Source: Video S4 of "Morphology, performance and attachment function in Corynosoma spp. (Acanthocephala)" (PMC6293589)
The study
The authors compare body shape and muscle arrangement in 13 species of Corynosoma, thorny-headed worms that live in the gut of marine mammals, and film live larvae of two species to learn how the muscles work in attachment. The body has an inflated, spiny foretrunk, which carries the retractable hooked proboscis, and a narrower hindtrunk behind it. The ventral side of the trunk bears spines to a variable extent.

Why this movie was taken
It is part of the recordings of body movements in live worms. It shows one female cystacanth (sexually immature larva with adult form) of C. cetaceum, removed from a flounder (Xystreurys rasile) and placed in 0.9% saline in a Petri dish, detached from any host tissue. Single view, transmitted light through a stereomicroscope (20–40×), no stain or fluorescent marker. No clock or scale bar is printed in the frames shown; frame interval and playback speed are not stated.

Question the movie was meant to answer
How do the foretrunk and hindtrunk change shape and position relative to each other as the live worm moves?

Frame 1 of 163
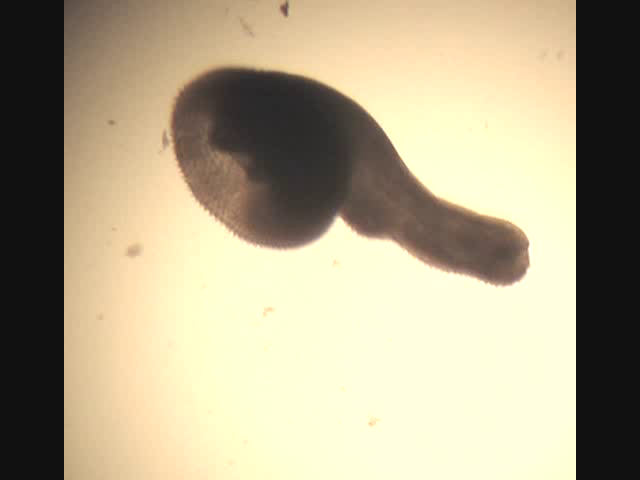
This juvenile female thorny-headed worm works as a fluid-filled, muscular attachment device. Acanthocephalans have no gut and take up nutrients through the tegument (PMC10288976). Beneath it lie circular and longitudinal muscles that squeeze the fluid of the body cavity, so shortening one region can swell or stiffen another, while separate retractors pull in the hooked proboscis. In a dolphin host, C. cetaceum lives mainly in the pyloric stomach, with some worms in the main stomach and upper duodenum (PMC5863374). There the proboscis anchors the worm, and the spiny foretrunk and ventral trunk are thought to be pressed against the gut wall as a second hold. Free in saline, this larva has nothing to grip, so the movie probes what its trunk muscles can do to foretrunk and hindtrunk unaided.

At this moment the foretrunk is inflated into a broad bulb and the hindtrunk is extended behind it as a narrower cylinder. No proboscis projects, so it is probably retracted. Spines fringe the broad face of the foretrunk and continue along one edge of the hindtrunk, marking the ventral side; the opposite, dorsal edge of the hindtrunk is smooth. This matches the related C. australe, where spines cover only the front of the disc dorsally but run onto the hindtrunk ventrally (PMC5628790). A sharp ventral crease where the two regions meet suggests a flexible hinge, perhaps already partly flexed. The foretrunk's dense interior transmits little light and probably combines the indrawn proboscis and neck with packed organs and muscle, beside a thinner, translucent spiny wall. A single frame cannot show which muscles are contracting.

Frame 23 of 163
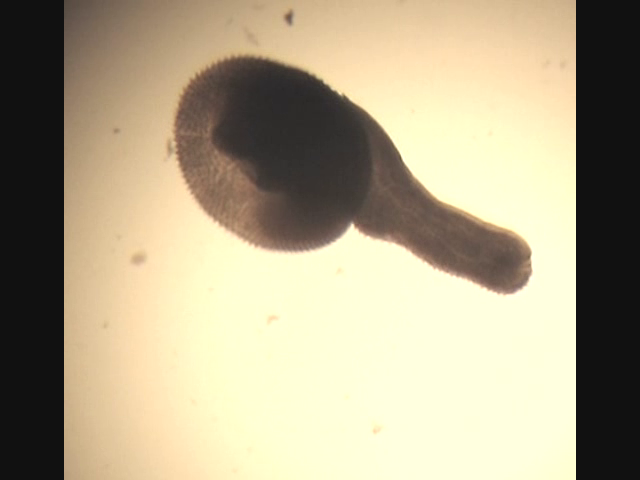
The foretrunk is spreading into a rounder, disc-like pad while the hindtrunk stays nearly still. Over successive frames its dorsal shoulder rises and its rear edge moves back over the hindtrunk's base, until the smooth slope joining them becomes a step. The worm's outline gains about 4% in area, most of it in the foretrunk. The ventral crease shifts back too, yet the hindtrunk's tip barely moves, so the foretrunk is acting on its own rather than the whole worm rolling over.

Spines now stand along the foretrunk's dorsal edge up to that step, where the smooth wall of the hindtrunk's base begins. Foretrunk muscles are probably pulling the spiny disc flatter and tilting it, with body fluid spreading the wall; a local twist toward the viewer could contribute. Against a gut wall, such a movement might bring more spines into contact. No proboscis emerges, so the trunk can reshape without its eversion.

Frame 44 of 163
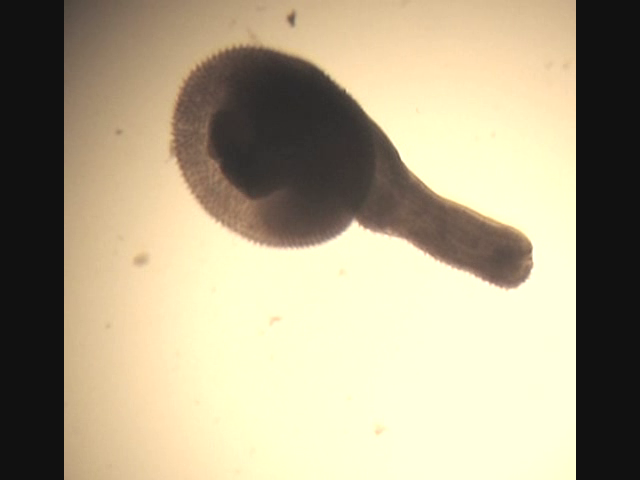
The foretrunk keeps working while the hindtrunk holds its shape, and the main change is now inside the bulb. Little happens at first. Then, mostly in the later part of the interval, the front margin of the dense inner mass loses its scalloped outline and fills out into a rounded lobe toward the ventral side, while tissue nearer the dorsal front becomes a little more translucent. Deeper muscle or organs are probably being shifted by local contraction, with body fluid redistributing around them. The lobe could include the retracted proboscis apparatus, but its identity is unclear here, and tilting could also change its outline.

The foretrunk continues to spread slowly: its dorsal front rises further and the bulb widens by a few percent more. At the same time its rear step softens back into a slope with less prominent spines, so the disc's rear edge is rearranged without the bulb deflating. The ventral crease and hindtrunk tip shift together slightly, giving no clear evidence of hinge bending. No proboscis emerges.

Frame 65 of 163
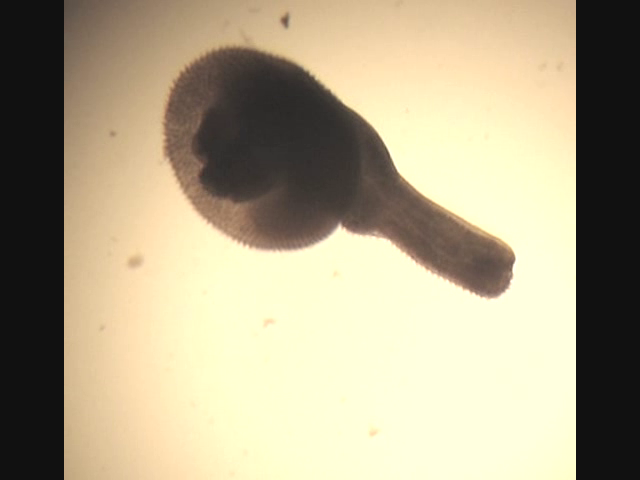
The worm moves in two steps: its inner mass first advances within the foretrunk, then the hindtrunk is drawn in and bends slightly. In the first half of the interval, a deep cleft divides the mass's front edge into two lobes, which approach the foretrunk wall and narrow its translucent zone. They then hold this shape. Muscle pull or displaced body fluid is probably pushing the contents forward, although a change in tilt could alter their outline. Still no proboscis emerges, so this need not be the start of eversion.

The hindtrunk responds mainly at the end. The foretrunk's rear border and ventral crease draw forward, while the hindtrunk tip moves toward the foretrunk and a few degrees ventrally. The dorsal junction simultaneously bulges into a smooth hump. Longitudinal muscle is probably shortening, more strongly ventrally, with fluid swelling the relaxed dorsal side. This gives the first modest support for the hinge suggested earlier; in a host, such bending could bring the spiny ventral surface closer to the gut wall.

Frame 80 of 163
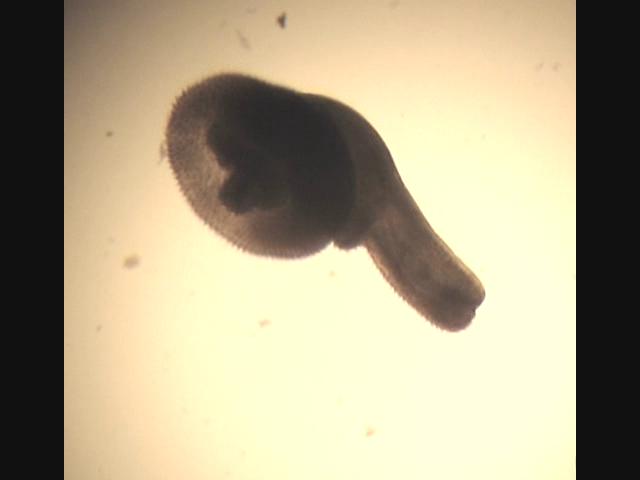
The worm is now bending its hindtrunk clearly toward the ventral side, making this the strongest evidence so far for a hinge behind the foretrunk. The bend builds steadily from the start of the interval, swinging the hindtrunk roughly 15–20 degrees. Ventral tissue just behind the crease bunches into a short fold, with a second crease forming behind it, while the dorsal junction lengthens into a broad, smooth arch. Longitudinal muscle is therefore probably shortening more on the ventral side, with the dorsal wall relaxing and stretching over displaced body fluid.

The foretrunk changes at the same time: its dorsal front sinks, its disc narrows from dorsal to ventral, and the two inner lobes withdraw from the front wall, widening the translucent zone. The earlier forward shift was thus temporary. Retractor pull or fluid moving backward could explain this, although tilt may contribute. It does not rule out preparation for proboscis eversion: in the related C. australe filmed in the same study, the foretrunk also arches dorsally over a deepening ventral crease just before the proboscis and neck emerge. On a gut wall, this bend could bring foretrunk and hindtrunk spines to bear together.

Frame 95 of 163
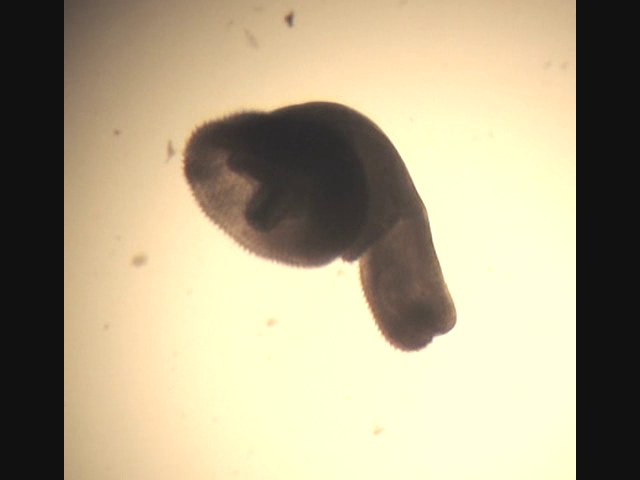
The worm deepens its ventral flexion, and the foretrunk now joins in clearly. The hindtrunk swings roughly another 20 degrees, while also becoming shorter and stouter. This suggests general longitudinal shortening added to the stronger ventral pull, with body fluid widening the cylinder. The ventral fold is squeezed between the two regions, and a crease now runs from it obliquely across the trunk, showing where the body wall is buckling. That strengthens the case for a localized hinge.

The foretrunk responds mostly later: its dorsal front sinks steadily, narrowing the disc to a blunter, wedge-like front. The smooth dorsal arch behind it now stands higher than the spiny rim, with a shallow notch between them. Foretrunk muscles are probably drawing the dorsal front down and back as fluid fills the arch, although tilt could exaggerate the narrowing. The inner lobes shift with the foretrunk and no proboscis emerges. In a host, this could clamp both spiny regions toward the gut wall.

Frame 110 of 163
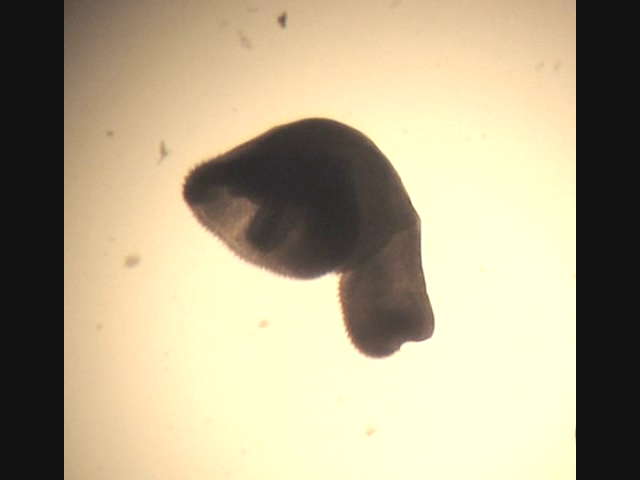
The worm carries its ventral flexion further, with the foretrunk now reshaping more than the hindtrunk. Its spiny dorsal front sinks steadily throughout, the shallow notch behind it smooths into a long slope, and the once rounded disc narrows to a blunt point. The translucent zone shrinks as its walls draw closer around the inner lobes, and the worm's outline loses about a tenth of its area. Foretrunk muscles are probably pulling this front ventrally and displacing fluid toward the broad dorsal arch and into the body's depth, although rolling could exaggerate the taper. No proboscis emerges.

The hindtrunk swings only about another 5–10 degrees, becoming slightly shorter, consistent with continued longitudinal shortening. The ventral fold disappears into the closing crease, while a blunt corner sharpens on the dorsal wall at the far end of the oblique crease, further supporting a localized hinge. The notch at the hindtrunk's tip also opens, perhaps as contraction deforms the genital end. With both ends curling ventrally, the worm might pinch host tissue between its spiny regions.

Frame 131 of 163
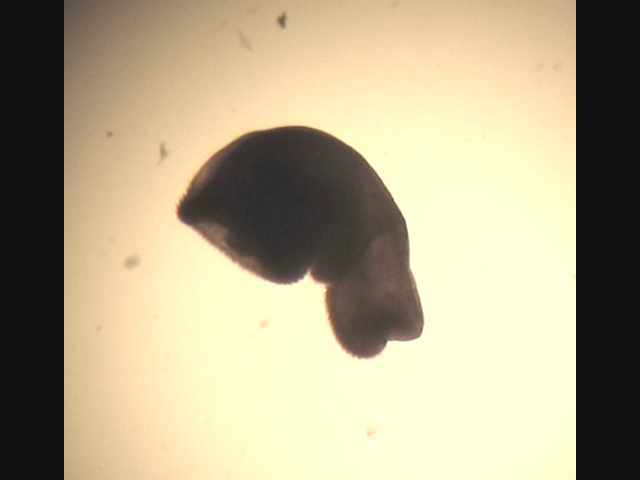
The worm now works mainly with its foretrunk, while the hindtrunk's ventral swing all but stops. The foretrunk's spiny front sinks ventrally to a sharper point, fastest early in the interval, then holds and is just beginning to lift by the end. The long dorsal slope behind it swells into a smooth dome, and the inner mass advances toward the ventral wall until its lobes merge and little of the translucent zone remains. Foretrunk muscles are probably drawing the spiny disc ventrally and pushing fluid and organs against the relaxed dorsal wall, although rolling could also hide the translucent zone.

At the hinge, the ventral fold squeezes back out between foretrunk and hindtrunk and a cleft opens in front of it, so the earlier closure was reversible. The dorsal corner becomes blunter while a shallow dent forms at a fixed place behind it, suggesting that the wall now buckles at a second site nearer the tail. Foretrunk and hindtrunk thus seem able to flex partly independently. The point resembles the one C. australe shows beside its ventral opening shortly before eversion and after retraction of the proboscis, so it is probably the dorsal rim of the disc rather than an emerging proboscis, which is not seen.

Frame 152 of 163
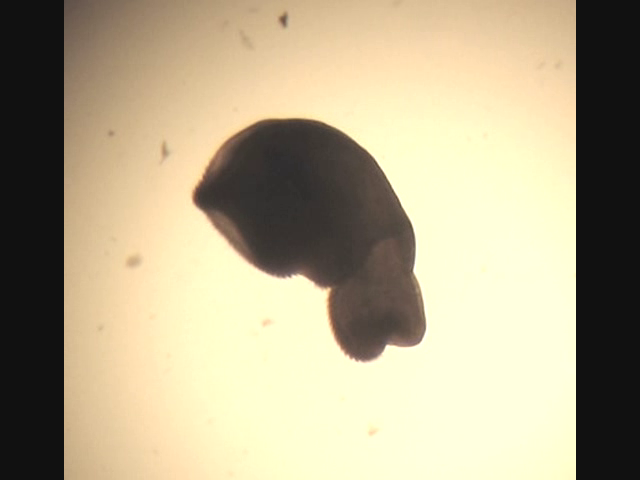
The worm begins to undo its ventral flexion at the front, while the hindtrunk keeps nearly the same direction and length. The foretrunk's pointed spiny tip lifts steadily, swinging its ventral face roughly 5–10 degrees away from the hindtrunk, and the cleft ahead of the ventral fold opens into a shallow notch. Ventral longitudinal muscle is probably relaxing here, letting body fluid refill the fold, which broadens into the bulb's outline. Spines on this unfolded wall suggest that the ventral spine field continues across it.

Flexion is now held mainly at the rear of the hinge: the dorsal dent sharpens without changing place, opposite the remaining ventral crease, forming a waist in front of the stubby hindtrunk. Local circular contraction or passive buckling under uneven fluid pressure could make this waist. The inner mass keeps a smoother margin beside a narrow translucent strip, and no proboscis emerges. The opening fold argues against simple rolling, though slight roll could contribute, and supports partly independent control of the two regions.

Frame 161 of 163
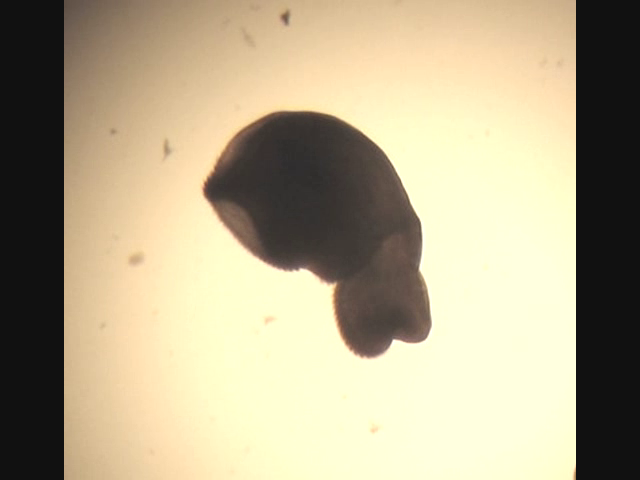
The worm keeps unbending its foretrunk, a little more slowly, and shifts its contents inside it. The inner mass withdraws steadily from the ventral front wall, leaving a concave margin and broadening the narrow translucent strip into a clear pocket, most obviously late in the interval. Fluid is probably entering this space as the organs are pulled or squeezed backward, partly reversing the earlier crowding; slight roll could also expose more of it. The spiny tip draws back and lifts a further 2–3 degrees, and the dorsal dome rises slightly, so mild longitudinal shortening may accompany the ventral relaxation.

The hindtrunk nearly keeps its direction and its stubby shape, with the ventral fold and waist intact. The dorsal wall just ahead of the waist forms a sharper corner, suggesting that it is still buckling over the maintained bend. The foretrunk can thus redistribute its contents and begin to straighten while the hindtrunk stays flexed, further supporting partly independent control. The proboscis again remains inside, so none of the trunk movements followed here required its eversion.

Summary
This gutless, fluid-filled worm probably moves by muscles pulling a flexible body wall around fluid and organs, so shortening on one side bulges another. No printed clock or stated frame interval allows timing, so frame numbers stand for time; each image is repeated for three frames, so very short pauses cannot be judged. At frame 1 the foretrunk was a broad, spiny bulb with an extended hindtrunk. By frame 23 the foretrunk had spread into a disc, and it went on widening slightly to about 49 while its rear step softened, with the hindtrunk almost still. Around frame 65 the inner mass had advanced and the hindtrunk began drawing in. From 65 to 110 the hindtrunk swung ventrally by about 45–50 degrees in all and became shorter and stouter, while the dorsal junction arched. The foretrunk joined in, its front sinking ventrally and narrowing to a point by about 125, as the worm's outline lost over a fifth of its area. From 131 to 161 its tip lifted by about 10 degrees and the cleft ahead of the ventral fold opened, but the hindtrunk stayed flexed behind a narrow waist. No proboscis emerged.

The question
The movie answers this partly. It clearly shows the hindtrunk folding ventrally toward the foretrunk (compare frames 44 and 95) and becoming short and stubby by 131. The foretrunk changes from a rounded, spiny disc (44) to a wedge (95) and then to a domed body with a ventrally directed point (131). The two regions can move partly independently: the foretrunk reshapes first (1–44), both flex together (80–110), and the foretrunk partly unfolds while the hindtrunk stays bent (131–161). One unstained view cannot identify the contracting muscles or fully exclude rolling. Without host tissue, a clamping role in attachment is only inferred, and full re-extension is not seen.

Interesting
First, the hinge is not a single joint. A ventral fold lies between two creases, the rear one present from about 80; the front crease later opens (131–152) while the rear one stays shut, opposite a dorsal dent that deepens from about 116 at a fixed place behind the earlier dorsal corner. Bending may thus be held at either of two sites. I am fairly sure of the two sites, less of their cause. Filming from two views, then mapping muscle with phalloidin, could separate active constriction from passive buckling.

Second, the inner mass advances and withdraws repeatedly (44–65, 80, 131–161) without proboscis eversion. Fluid and organs may act as movable packing that stiffens the foretrunk. Alternatively, these may be incomplete eversion attempts: in the same study's films of C. australe, similar arching and creasing comes just before the proboscis and neck emerge, and a similar pointed rim appears before eversion and after retraction. Longer recordings, with live micro-ultrasound or optical coherence tomography to follow the proboscis in depth, could tell these apart.

Third, the notch at the hindtrunk's tip deepens as the trunk shortens, separating a spiny ventral lobe from a smoother dorsal one (1, 95, 131). The female genital pore of C. australe is subterminal (PMC5628790), so muscle may be pulling in the genital end here, perhaps sheltering the opening; this is tentative. End-on filming and sections of worms fixed extended or contracted would test it.

